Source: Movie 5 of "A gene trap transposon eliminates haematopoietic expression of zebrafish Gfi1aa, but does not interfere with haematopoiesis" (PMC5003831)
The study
The authors characterise a zebrafish line in which a transposon carrying GFP is inserted in the gene gfi1aa, and study blood formation in embryos, including the haemogenic endothelial cells of the dorsal aorta, by live confocal imaging.

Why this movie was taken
It is a supporting observation in embryos with two independent reporters, not the gene trap line. The live flk1/kdrl:gfp;csl:cer double transgenic embryo is otherwise untreated and held in 1% low melting point agarose. flk1/kdrl:egfp (green) reports endothelial cells; csl:cer (blue) reports Notch signalling and, among endothelial cells, marks arterial ones. Cells with both look cyan. One panel: single 1.5 µm sagittal optical sections, anterior left, dorsal up. Filming started at 30 hours post fertilization, one image every 3 min. Scale bar 10 µm (bottom left); a small clock is at bottom right. A white arrow, shown in some frames, marks a haemogenic endothelial cell of the dorsal aorta. No structures are labelled in the frames.

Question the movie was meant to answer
How do the shape and position of the arrowed cell, relative to its neighbours and the vessel, behave over time?

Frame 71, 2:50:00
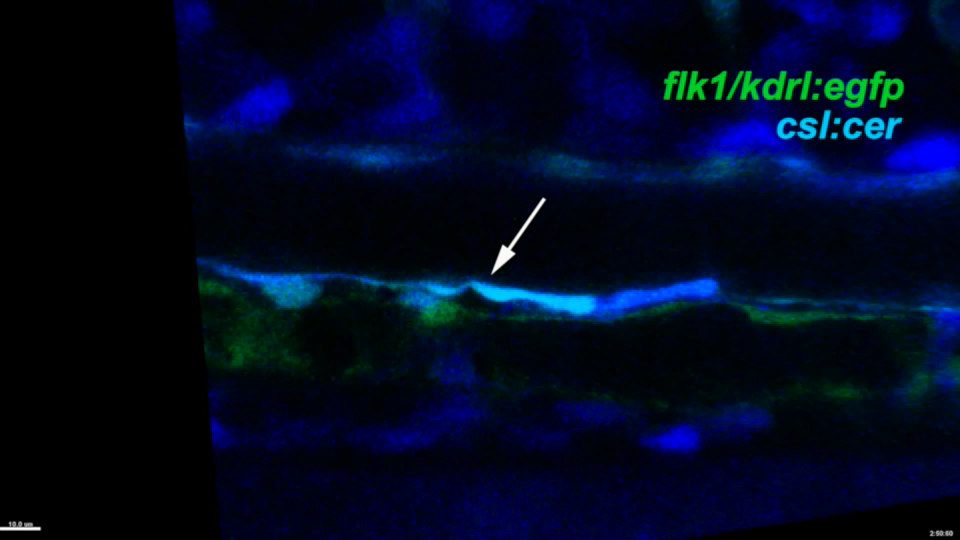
This is the trunk of a zebrafish embryo, where the floor of the dorsal aorta both contains blood flow and produces blood stem and progenitor cells. Its flat endothelial cells carry kdrl:egfp together with csl:cer, the mark of Notch-dependent arterial identity. The unlabelled space between the thin roof and floor is the lumen. The kdrl-positive, largely csl:cer-poor endothelium just below is probably the cardinal vein, and other csl:cer-positive cells around the vessels are non-endothelial.

In other zebrafish work, haemogenic cells of the floor bend, round up and leave into the space between artery and vein, while neighbours close the wall behind them. This endothelial-to-haematopoietic transition needs no division. The movie asks whether the arrowed cell does this, and how its neighbours respond.

For now the arrowed cell is still built into the wall. It is strong in both reporters, about 30 µm long, only a few micrometres thick, and stretched along the vessel axis, with a slight kink near its anterior end. It abuts a posterior neighbour rich in csl:cer but weaker in kdrl:egfp. Further anterior, a double-positive cell bulges below the floor, possibly already emerging. If the clock counts from filming onset, the embryo is about 33 hours old.

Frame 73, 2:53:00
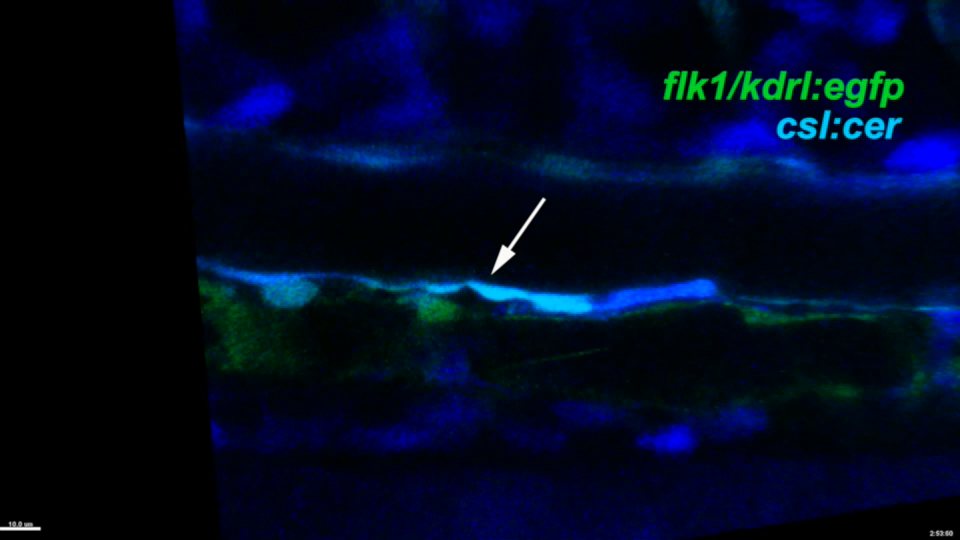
The arrowed cell remains part of the aortic floor. Over this single 3-minute step it keeps its length, its junction with the csl:cer-rich posterior neighbour and its anterior kink, so it shows neither rounding nor exit. Its underside looks slightly more uneven, with the posterior half thicker than the anterior, but one optical section cannot separate early bending from a small shift in plane.

The space between artery and vein is more active. A small, faint csl:cer-positive profile now lies beneath the arrowed cell, perhaps a process of a neighbouring cell or the edge of one entering the section. Just anterior, the csl:cer-positive profile under the floor has shrunk, leaving the kdrl-positive cell beside it clearer. That could be movement out of the section.

The anterior double-positive cell looks rounder but still touches the floor, which fits emergence without proving it. The brief thin streak in the probable vein may be a fast-passing blood cell.

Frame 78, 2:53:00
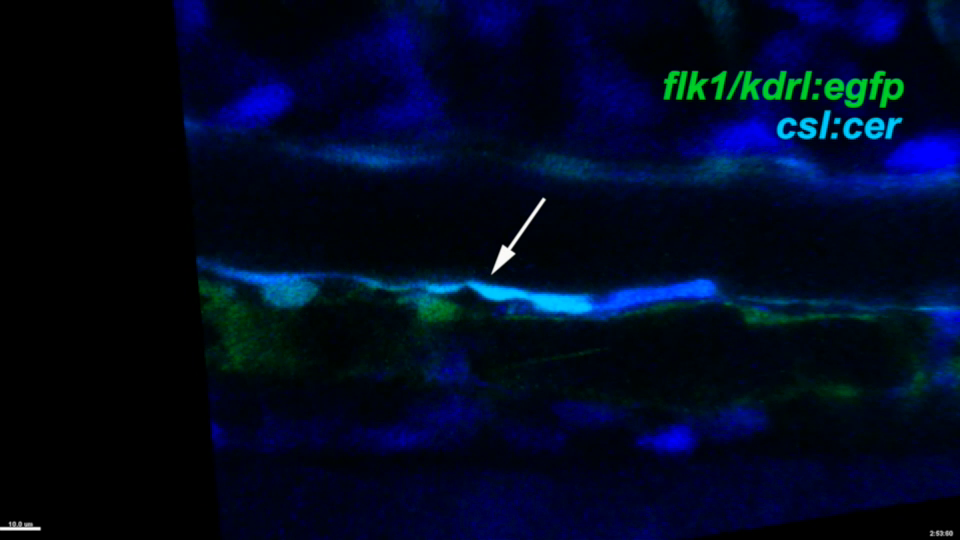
No biological time passes here: the clock stays at 2:53:00 and the same image is held. The unchanged arrowed cell is therefore not evidence of a pause in its behaviour. The streak in the probable vein is still there for the same reason, so it cannot be read as an object that lingers.

The held view does refine the anatomy. The arrowed cell's underside arches over the small, faint csl:cer-positive profile, which sits in a pocket between the aortic floor and a thin kdrl-positive layer, probably the roof of the vein. The uneven underside may thus reflect the cell fitting around a neighbour or its process as much as early bending. The anterior kink lies where the cell meets a thinner, dimmer stretch of floor, so it may mark the border with its anterior neighbour rather than a bend within the cell. One section cannot settle either point. The cell is still flat and in the wall.

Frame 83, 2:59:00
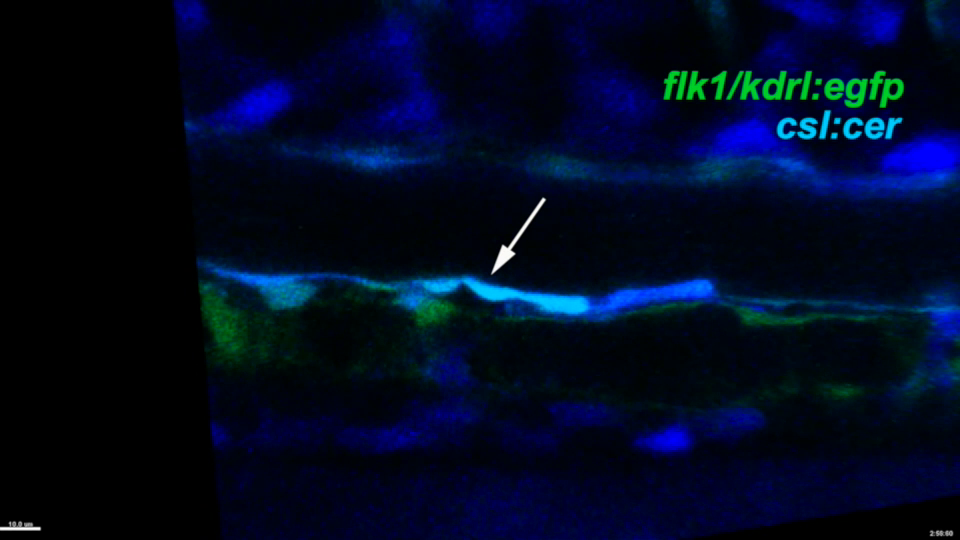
The arrowed cell stays flat in the aortic floor, still joined to its csl:cer-rich posterior neighbour, while the wall just anterior to it changes more. There the adjoining double-positive cell now appears thicker and more lens-shaped, and the two meet at a sharper peak pointing into the lumen. This supports reading the kink as a cell border. Contraction or bulging on either side could sharpen it, but the pulse or a shift in plane could too.

Beneath that border, the csl:cer-positive profile beside the kdrl-positive cell is conspicuous again, so its earlier shrinkage was not lasting departure; a cell or process probably moved back into the section. The small profile under the arrowed cell is less distinct, so it may have been just as transient.

Further anterior, the double-positive cell has become wedge-shaped, broad along the floor and tapering toward the vein. Its rounding was therefore not steady progress toward exit; it remains attached, and its shape probably fluctuates.

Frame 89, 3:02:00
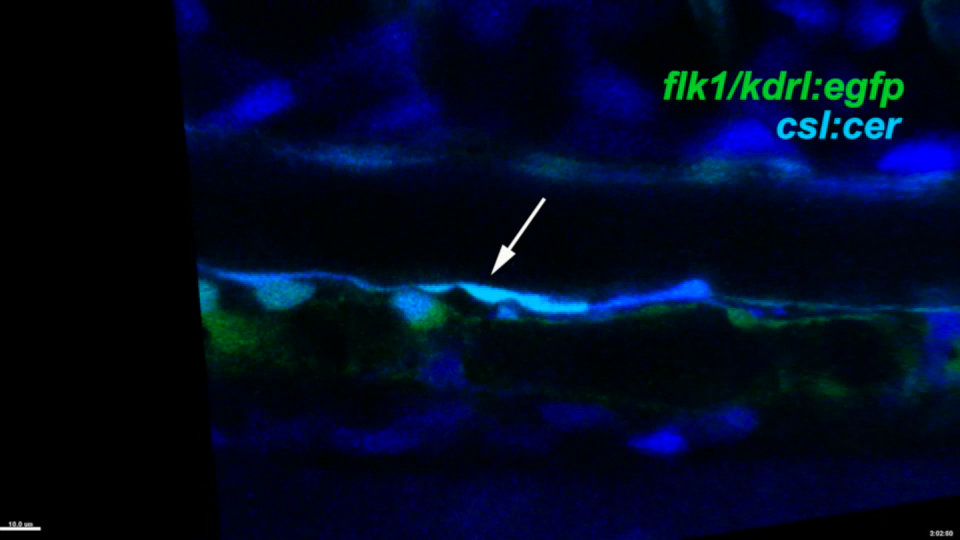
The arrowed cell remains flat and joined to the floor while its thickness redistributes. Its thickest part first shifts from the posterior toward the anterior half, leaving the posterior end thinner, and then spreads more evenly toward the middle. Its length barely changes, so this is not progressive rounding. Its cell body or cortex may be remodelling, though the pulse or a small change in plane could show a different slice.

The small csl:cer-positive profile beneath it sharpens and persists in the hollow of its underside. I was wrong to suggest it was transient, and this favours a real neighbouring cell or process.

The lens-like thickening anterior to the kink is lost, leaving a thin stretch of floor. Just below, the csl:cer-positive profile is now rounder and appears to carry some kdrl:egfp, suggesting an endothelial-derived, possibly haemogenic cell; overlap with its kdrl-positive neighbour is possible. The farther anterior cell has rounded again beneath the floor, supporting fluctuating shape rather than completed exit.

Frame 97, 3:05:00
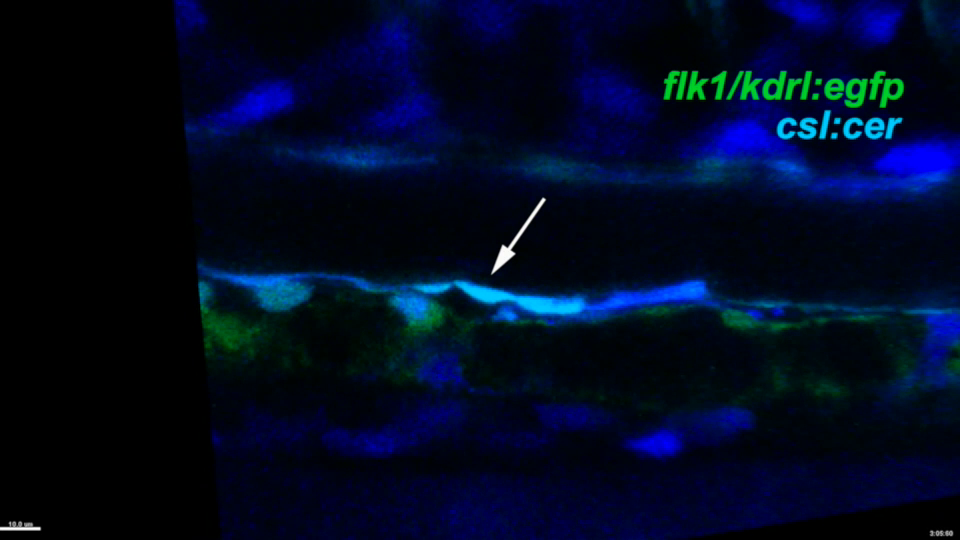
The arrowed cell is still reshaping within the aortic floor without leaving it. In this single 3-minute step its bulk shifts back toward the posterior half, which thickens and sags slightly toward the vein, while the anterior half slims. Its length and both contacts are kept. A shift that reverses within minutes looks more like fluctuation than steady bending, and could be cortical remodelling, the pulse or a slightly different slice.

The floor just anterior has thickened again, and the peak between the two cells is sharper, so the loss of its lens-like shape was temporary. The csl:cer-rich posterior neighbour changes too: its knob-like far end evens out into a thicker strap. Change in several adjoining cells at once favours a shared cause, such as wall movement or plane shift, over a programme confined to the arrowed cell.

The small csl:cer-positive profile stays in its hollow, strengthening the case for a real neighbour or process, while the profile below the border becomes less round.

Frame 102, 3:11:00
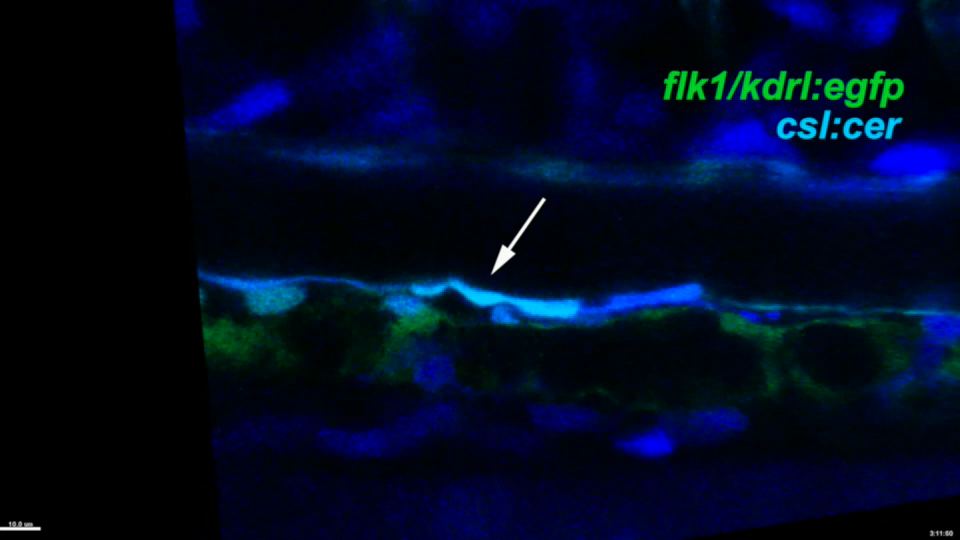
The arrowed cell stays anchored in the aortic floor while its bulk swings forward and back. By 3:08 its anterior half thickens and its posterior half thins; by 3:11 the posterior half is thick again. Its length and contacts hold, so there is no net rounding or exit.

Reversal at successive time points, with neighbours changing too, fits different phases of the pulse or slightly different slices better than a cell-specific programme. The vein and tissue below also shift about 2 µm anteriorly by 3:11, so tissue movement probably contributes, though cortical remodelling remains possible.

The small csl:cer-positive profile fills out and stays in its hollow, now clearly a rounded body, more likely a cell than a thin process. At 3:08 a csl:cer-rich strip also lies under the arrowed cell's posterior end, perhaps its posterior neighbour underlapping it, but it is less evident by 3:11. Just anterior, the floor thickens as the profile below it flattens, possibly as the plane catches more of one and less of the other.

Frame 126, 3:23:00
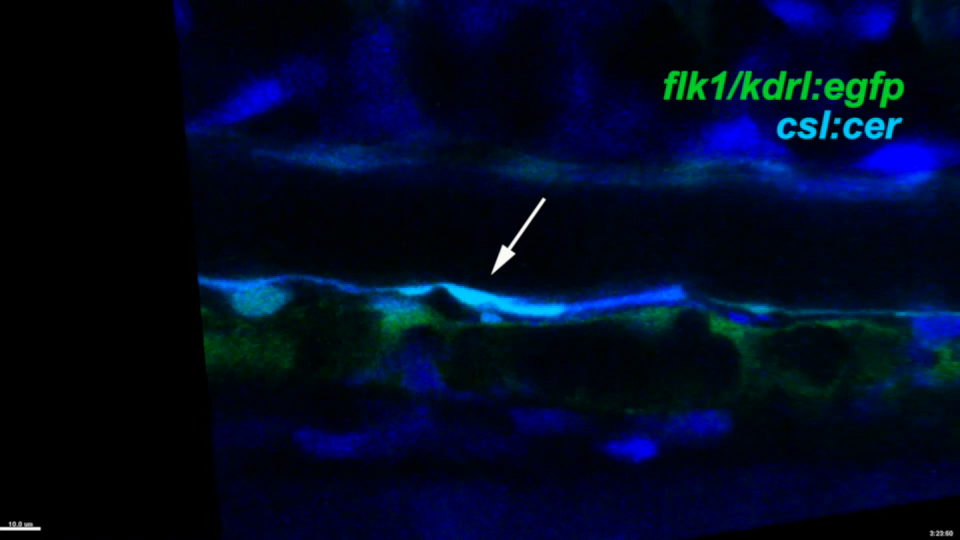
The arrowed cell remains spread in the aortic floor, about 30 µm long. Its posterior half stays thick through 3:17, then its bulk moves anteriorly by 3:20 and largely stays there at 3:23, tapering behind. This is less rapid than the earlier swings, so the pulse alone explains it less well. A csl:cer-rich strip again lies beneath the tapered end, as at 3:08. The pairing suggests that the posterior neighbour overlaps the arrowed cell and that slightly different slices reveal more of one or the other; real shape change is also possible.

The peak at the anterior border flattens by 3:23, while the small csl:cer-positive body keeps its place beneath the cell. Floor, vein and underlying tissue have moved about 4 µm anteriorly while dorsal tissue hardly moves, probably tissue deformation or growth rather than cell migration.

Farther anterior, the double-positive cell is now distinctly rounded beneath a continuous thin floor. This fits emergence with the wall closed above it, but it still touches the floor.

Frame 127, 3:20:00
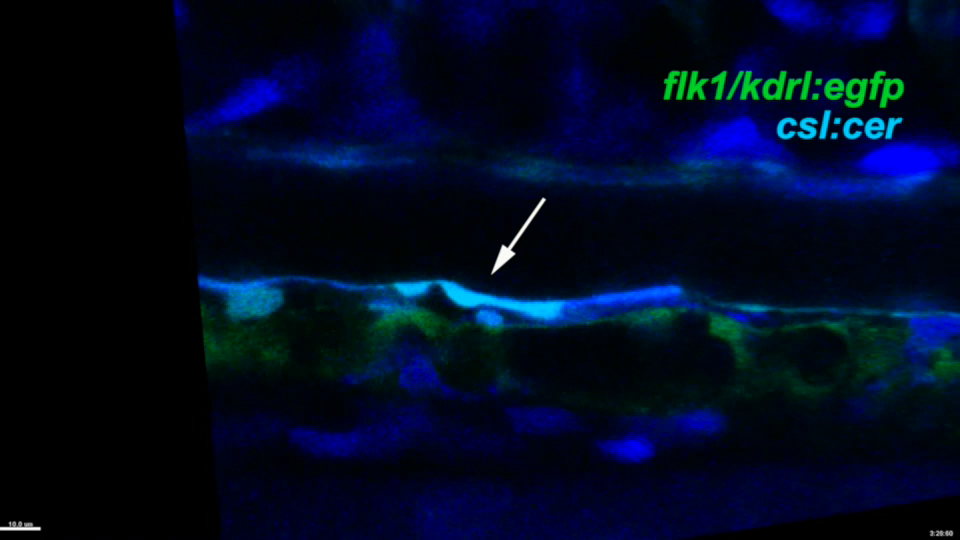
The arrowed cell swings back to a two-ended shape while staying anchored in the aortic floor. From 3:23 to 3:26 its middle thins from about 3.5 to 2.3 µm as it arches over the small csl:cer-positive body, and its posterior end refills to about 4 µm and becomes blunt. The tapered posterior end of 3:20 and 3:23 was therefore not a lasting redistribution. Its length of about 32 µm and both contacts are kept.

Its surroundings change in the same three minutes. The anterior neighbour's lens-like thickening returns, and the small body goes from flat and touching the cell's underside to rounded and separate. The farther anterior double-positive cell goes from rounded to flatter and more broadly attached, so its rounding at 3:23 was not steady progress toward exit. Such joint changes favour wall motion or a shifted slice over a programme confined to the arrowed cell, though cortical remodelling remains possible. Nothing here shows the arrowed cell leaving.

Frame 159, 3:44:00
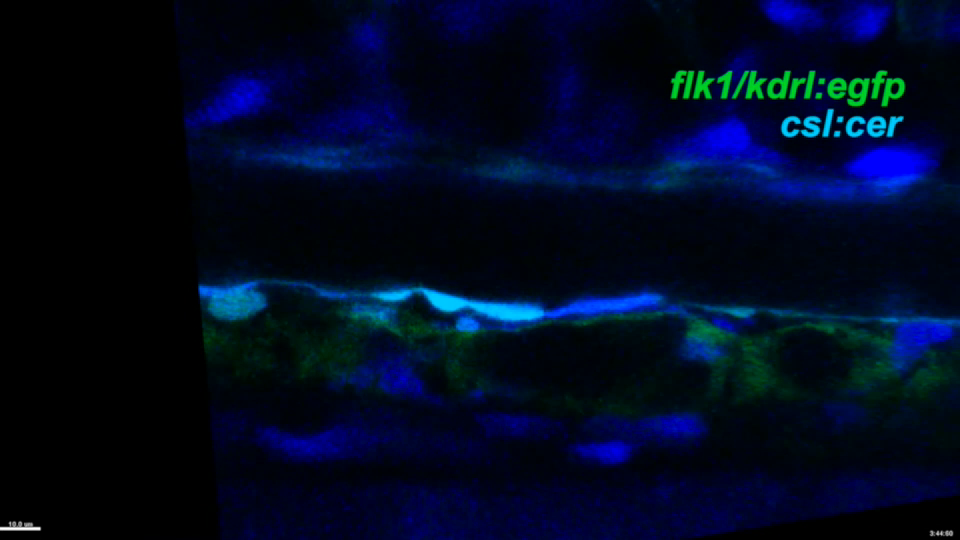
The arrowed cell is still holding its place in the aortic floor after 18 more minutes. It keeps its length of about 32 µm and its contacts with both neighbours. Its posterior end thins and refills within a few minutes, and its anterior half usually thins when the posterior half thickens, in step with the csl:cer-rich posterior neighbour. That see-saw fits the pulse or a shifting slice better than rounding or exit. At 3:44 it has two thick parts joined at a thinner waist. The anterior part looks slightly brighter in kdrl:egfp, so two overlapping cells are conceivable.

The floor, ventral tissue and the small csl:cer-positive body have moved about 5 µm anteriorly together. The body keeps its place beneath the arrowed cell, so it is probably resident in the subaortic space. Dorsal cells moved roughly half as far, suggesting tissue shear or growth.

The anterior double-positive cell is now a compact oval under a thin, continuous floor, with a dark gap beside it. This favours emergence, though it still touches the floor. Farther posterior, a csl:cer-positive profile has appeared among the kdrl-positive cells of the probable vein, perhaps by entering the section.

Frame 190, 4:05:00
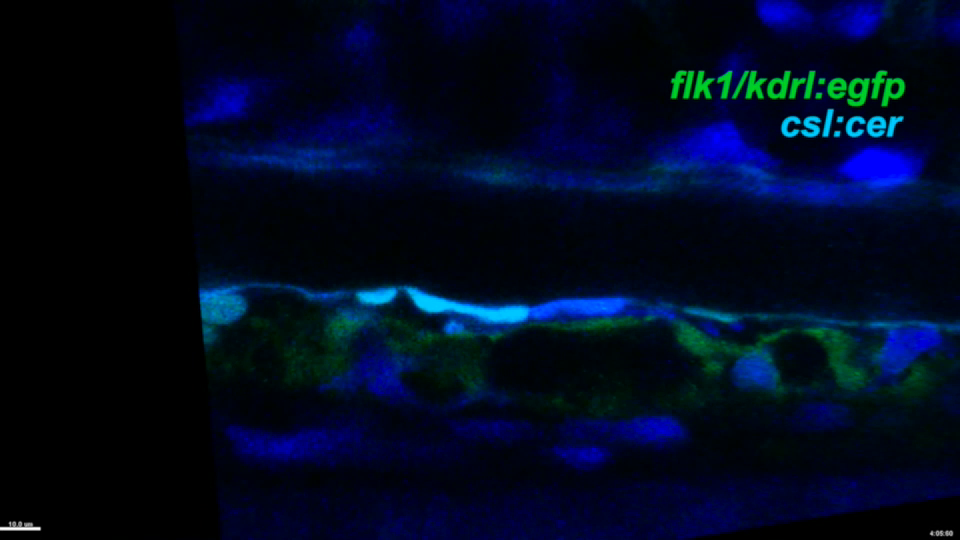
The arrowed cell stays in the aortic floor, keeping its length of about 30 µm and both junctions. Its anterior bulk, still clear midway, spreads along the cell by 4:05: again shape fluctuation without net rounding or exit, within tissue that has moved another 3–4 µm anteriorly.

Its neighbours change more. The anterior one ends compact, thick and bulging below the floor; the csl:cer-rich posterior one becomes shorter and thicker. A changing slice could contribute. The small csl:cer-positive body enlarges briefly, then fades, probably leaving the section.

The fastest behaviour is in the probable vein. The csl:cer-positive cell stretches ventrally, slides posteriorly, then rounds up against a kdrl-lined space, travelling about 14 µm in 21 minutes. It moves against the tissue drift, so active migration is likely, not just entry into the section. It could be a haematopoietic or a vessel-associated cell; its origin was not seen. The space beside it narrows, perhaps through venous remodelling.

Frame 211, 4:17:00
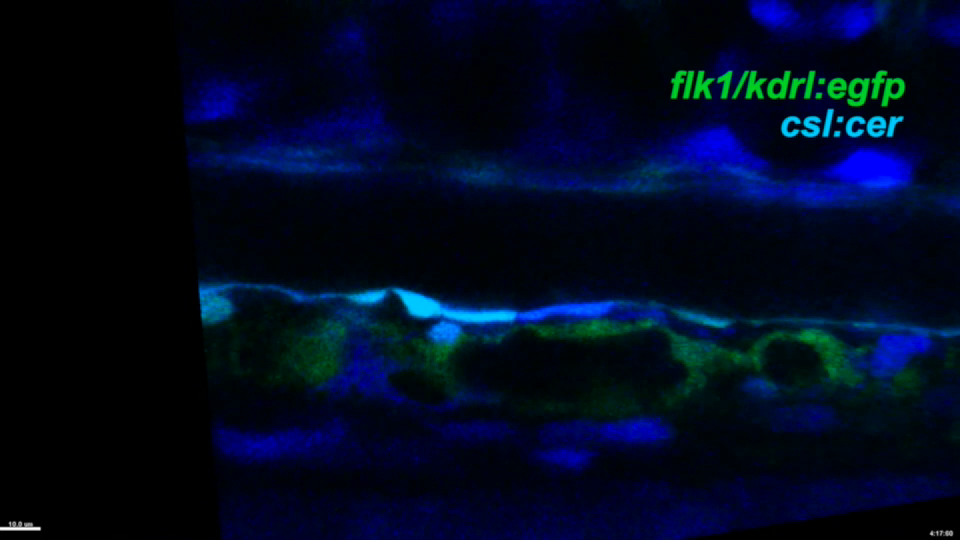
The arrowed cell ends this interval with its bulk at its anterior end while staying in the aortic floor, but this repeats an earlier shape rather than starting a new one. Its posterior half is thin at 4:08, refills at 4:11, and is a strap of about 2.5 µm at 4:14 and 4:17, while the anterior third is a wedge about 5.5 µm thick. Much the same wedge and strap were present around 3:50. Its length (about 30 µm) and both contacts persist, so this is not yet rounding or exit. The anterior neighbour slims and thickens at the same time points, so the pulse or a shifted plane can explain much of it; cytoplasm or the nucleus moving forward remains possible.

Beneath it, the small csl:cer-positive body grows from a fleck to a sphere about 7 µm wide, keeping its place as the tissue drifts 3–4 µm anteriorly. Its earlier fading was therefore only temporary, and it is probably a resident cell re-entering the section.

In the probable vein, the migrating csl:cer-positive cell shrinks to a faint remnant, most likely leaving the plane. The kdrl-lined space beside it becomes round and slightly wider, so its earlier narrowing was not lasting closure.

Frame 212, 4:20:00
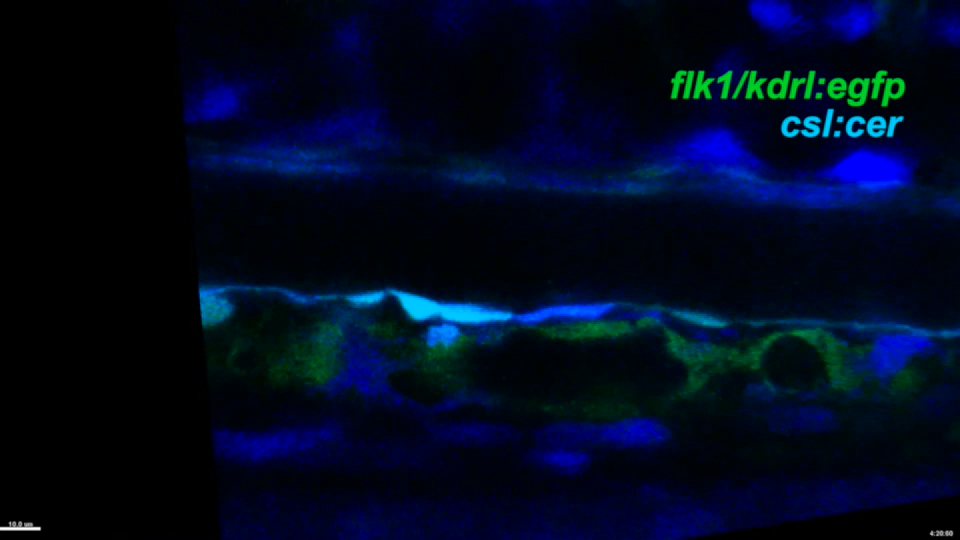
The arrowed cell fills out along its posterior half while still seated in the aortic floor. In 3 minutes the thin strap thickens from about 2.5 to 4 µm near its middle. The anterior wedge stays thick at about 6 µm, and the cell keeps its length of about 30 µm and both junctions. More of the cell is therefore in the section overall, which simple forward or backward flow of cytoplasm within this plane would not explain. The cell may be narrowing from side to side, as early bending would require, or the slice may be passing through a fuller part.

A small notch in its underside separates the wedge from the posterior half. It sits over the csl:cer-positive body, which turns from a sphere into a blockier, lobed shape, so the two appear to fit around each other. The notch could equally mark the overlap of two cells within the profile.

In the probable vein, the kdrl-lined space grows taller and rounder as the last csl:cer remnant beside it fades, which fits lumen expansion or a shifted slice.

